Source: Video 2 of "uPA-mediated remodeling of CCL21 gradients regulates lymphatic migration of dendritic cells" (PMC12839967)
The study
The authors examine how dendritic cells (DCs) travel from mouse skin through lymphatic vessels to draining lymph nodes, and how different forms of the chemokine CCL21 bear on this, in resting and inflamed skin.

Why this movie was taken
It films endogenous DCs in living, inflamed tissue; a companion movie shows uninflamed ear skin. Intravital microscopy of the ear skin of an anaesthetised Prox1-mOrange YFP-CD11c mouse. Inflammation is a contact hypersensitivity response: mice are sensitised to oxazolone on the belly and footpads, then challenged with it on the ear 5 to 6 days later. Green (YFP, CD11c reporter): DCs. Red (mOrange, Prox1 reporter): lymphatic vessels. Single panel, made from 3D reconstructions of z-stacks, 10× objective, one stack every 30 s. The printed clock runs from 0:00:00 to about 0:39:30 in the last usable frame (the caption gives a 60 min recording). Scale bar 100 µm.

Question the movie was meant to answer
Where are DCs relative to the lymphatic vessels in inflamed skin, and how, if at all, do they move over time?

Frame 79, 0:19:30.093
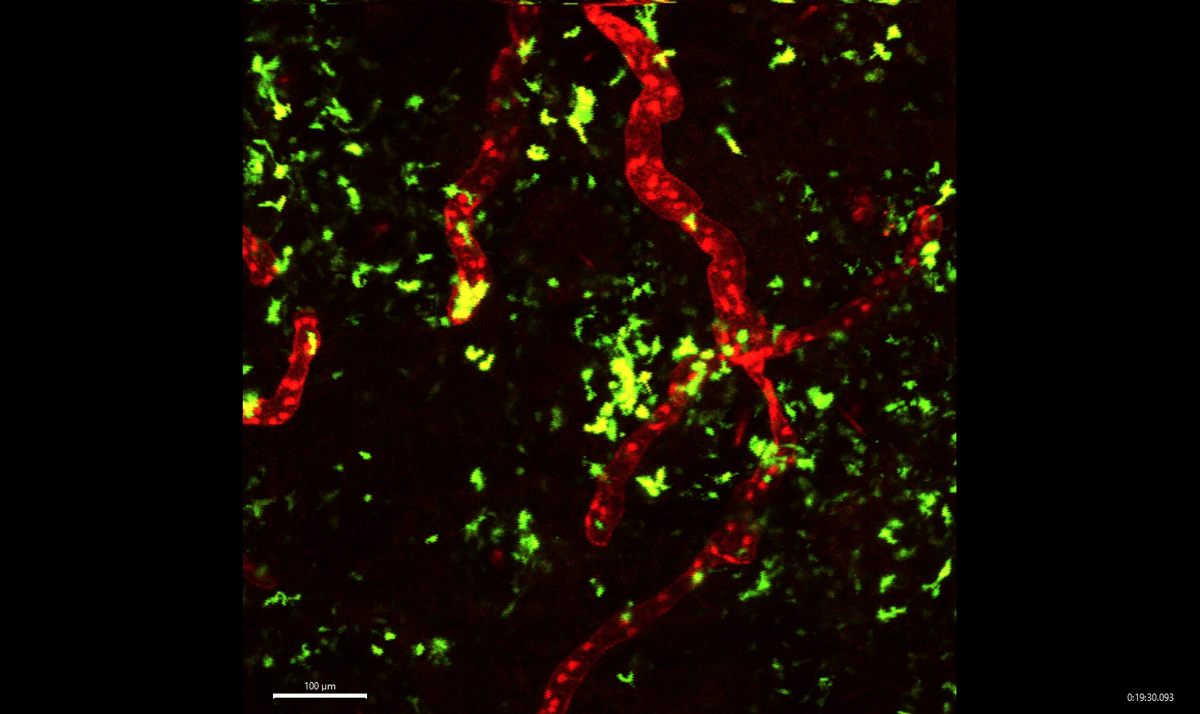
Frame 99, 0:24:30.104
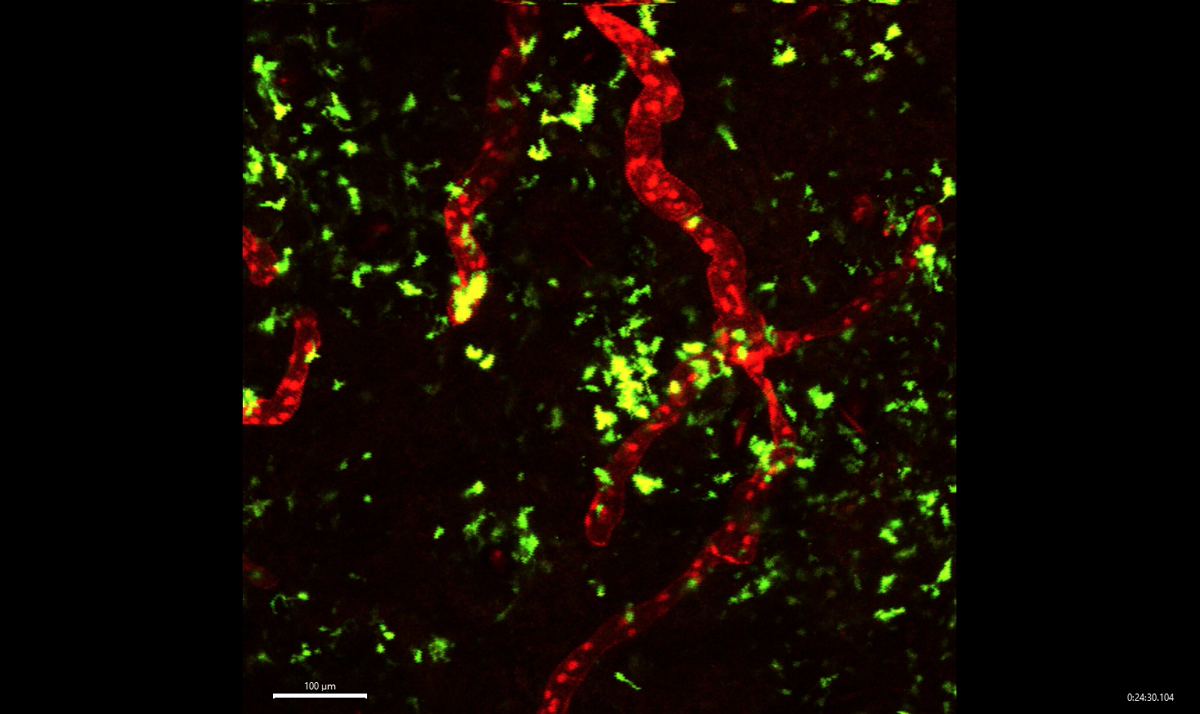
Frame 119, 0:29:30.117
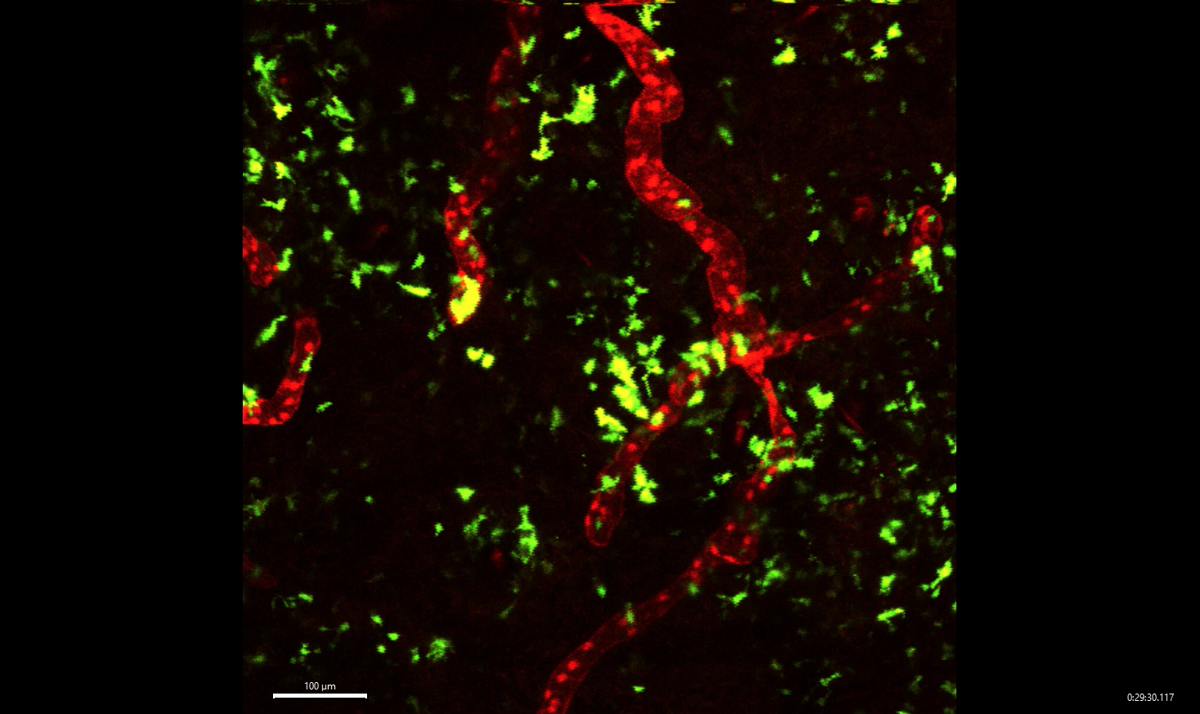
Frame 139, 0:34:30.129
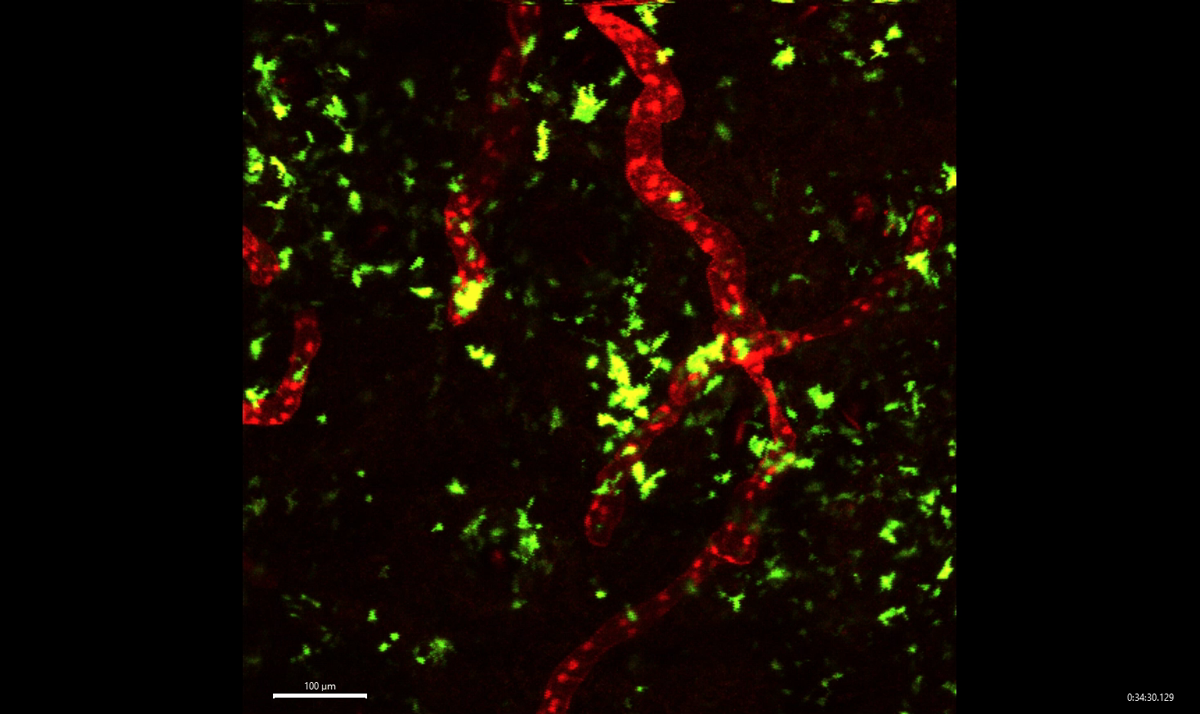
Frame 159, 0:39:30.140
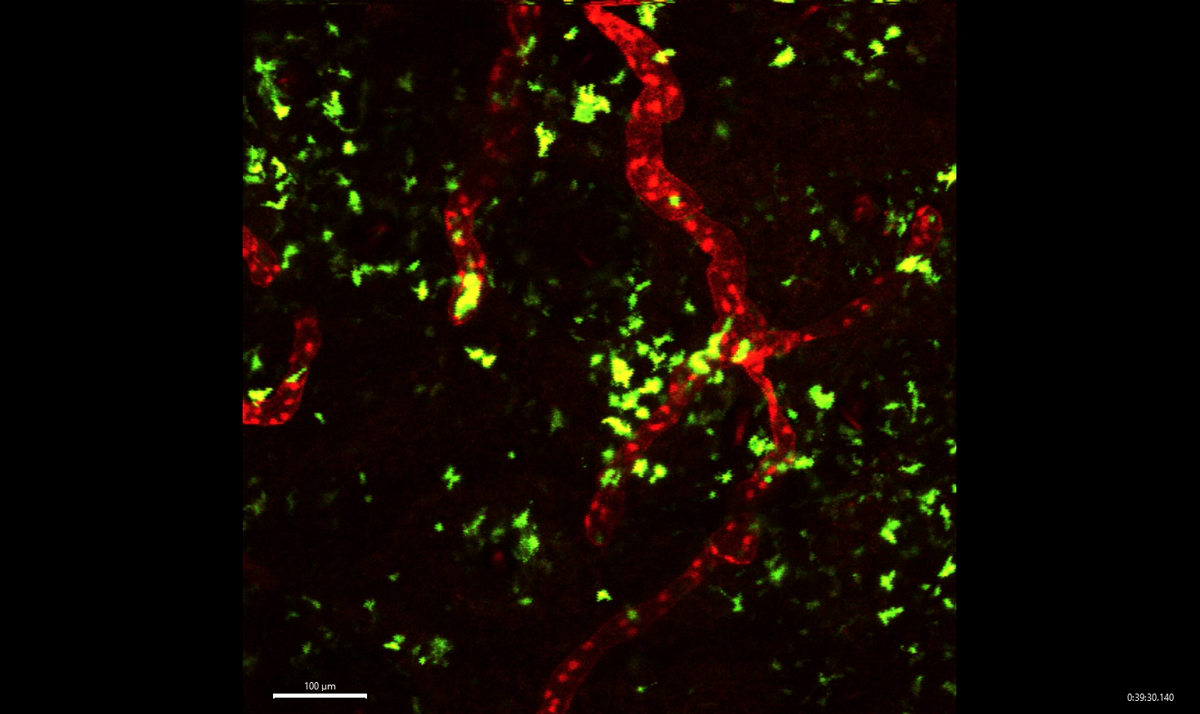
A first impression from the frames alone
One rounded DC makes repeated fast runs toward the blind end, against expected drainage, and pauses between them. Seen: a compact cell pinches off the crowd at about 22:45, lingers, then makes three separate advances the same way (about 27-29, 30-31 and 37:30-39 min), each far faster than its neighbours. Known: lymph in a blind-ended branch should drain away from the tip, and DCs inside inflamed capillaries usually crawl slowly and patrol. Inference: this is active scanning with some memory of direction, perhaps guided by bound cues or low flow. A cell sliding on the outer wall, or a brief backward pressure pulse, would look similar.

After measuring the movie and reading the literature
One immune cell crawls toward lymphatic dead end
In one movie of inflamed mouse ear skin, one dendritic cell moved about 130 µm along a small lymphatic branch toward its closed end, the opposite way from expected drainage, in fast runs separated by a brief turn-back and a long pause; whether it was truly inside the vessel, and why it went that way, was not tested.

This is one cell in one movie. Three tests that the strong claim needs could not be run: depth, lymph flow and chemokine are not in the data. 'Inside' is therefore inferred from a projection, and 'against drainage' from anatomy.

The cell itself is real. In the branch below the junction, a compact YFP-positive cell leaves the crowd at the neck and advances about 130 µm toward the closed tip in 16 minutes of printed clock time. The kymograph shows one continuous trace, and an automatic linker found the same track to frame 152. Drift is negligible.

The first reader's timing needs correcting. The cell advances about 21 µm, turns back about 8 µm, then makes one unbroken run of about 74 µm at roughly 13.5 µm/min; the runs listed at 27-29 and 30-31 minutes are parts of it. It stalls nearly six minutes beside another DC, then covers 36 µm at about 21 µm/min. It is the only one of 377 tracks above 9.2 µm/min over two minutes. The clock disagrees with the caption; on the caption's interval speeds halve, and the peak would fall within the range of uninflamed Video 1.

Inside is likely: pixels stay within the outline in 65 of 65 frames while the cell swings between walls. A cell on the upper or lower outer face would look the same. Passive carriage is unlikely: in the main run two of two neighbours moved slightly the other way. The evidence is incomplete, though: in the first short run the tip cell moved the same way (+6.9 µm), and in the last run only one neighbour could be measured. Published flow is about 9-15 times faster than the cell.

Directional memory is not supported by two or three runs and a reversal in a crowded tube. Stop-and-go DC patrolling in ear-skin capillaries is published (PMC6440485), with only about a fifth of net movement downstream. About a third of neutrophils crawl against flow in another tissue. DCs on flat lymphatic endothelium reach about 14-15 µm/min. Video 1 shows no equivalent but has no clear blind end.

The paper does not describe this cell. It predicts that soluble CCL21 should confuse downstream crawling in inflammation, and marks that untested. One cell fits but cannot test it, and another cell in the same field moved back toward the junction. What is left as new is a clear single example of a known behaviour.

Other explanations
1) Crawling on the outer wall, about 22%. For: no z; a cell on the top or bottom face would also show no overhang; caption says 'around or inside'; projected contact with an extravascular DC at f145-151. Against: no overhang at either side wall in 65 of 65 frames, and the fastest cell of a field of slow dermal DCs. Deciding test (z sections) not possible here.

2) Passive flow or a backward pressure pulse, about 6%. For: no tracer; the tip cell moved the same way in the first short run; the last run has only one comparison cell. Against: 2 of 2 neighbours did not follow the main run, the vessel did not shift, published capillary flow of 3-5 µm/s is about 9-15 times its fastest run, and it stalls for nearly 6 min.

3) Two cells joined into one track, about 10% for the last part (may overlap with other readings). For: merging at f145-151 and f157-159. Against: unbroken kymograph and an automatic track to f152. The f107-129 run is isolated and unaffected.

4) Another YFP-positive leukocyte, about 10% (separate question; CD11c-YFP is not fully DC-specific, established knowledge). For: compact and unusually fast. Against: nothing decisive.

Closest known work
Nearest: PMC6440485 (opened), intravital imaging of DCs in ear-skin lymphatic capillaries: about 75% alternate arrest and patrolling, about 15% patrol continuously, about 10% stay arrested. Same: tissue, cell type, stop-and-go. Differs: that classification used LPS/imiquimod or transferred DCs (its CHS part is about DC-T cell contacts), and the passages read do not follow a DC toward a blind tip. Left as new: one clear case of a long, fast excursion toward the tip; no new behaviour class.

PMC8161367 (review, opened): DCs arrest or patrol for hours; only about 20% of net movement (about 1.2 µm/min) is downstream; flow 3-5 µm/s does not carry them. Upstream excursions are therefore expected.

PMC5347029 (passages opened): neutrophils in cremaster lymphatics, 64-68% crawl with flow, the rest against it with reduced speed and straightness. Same: upstream luminal crawling in inflammation. Differs: cell and tissue; here the upstream cell is the fastest, n=1.

Source PMC12839967 (opened) cites Russo 2016 and Nitschke 2012; neither turned up in checks, and neither was read, so a published DC track toward a blind tip could exist there.

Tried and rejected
Stage drift or vessel movement (<=0.2 px). Spliced or repeated frames (none before f159). The small odd/even alternation in frame differences is read as video coding: frames are not averages of their neighbours and Video 1 shows it too. Three separate same-way runs: rejected, two of them are one. Direction memory: rejected for lack of numbers. Shared motion with neighbours: rejected for the main run; not excluded for the first short run (tip cell +6.9 µm) and only half tested in the last. Wall-edge values at f119-122 and f157-158 are unreliable, so containment rests on the silhouette test. Kymographs of five other vessels in Video 2 show movement both ways and no second run of this speed.

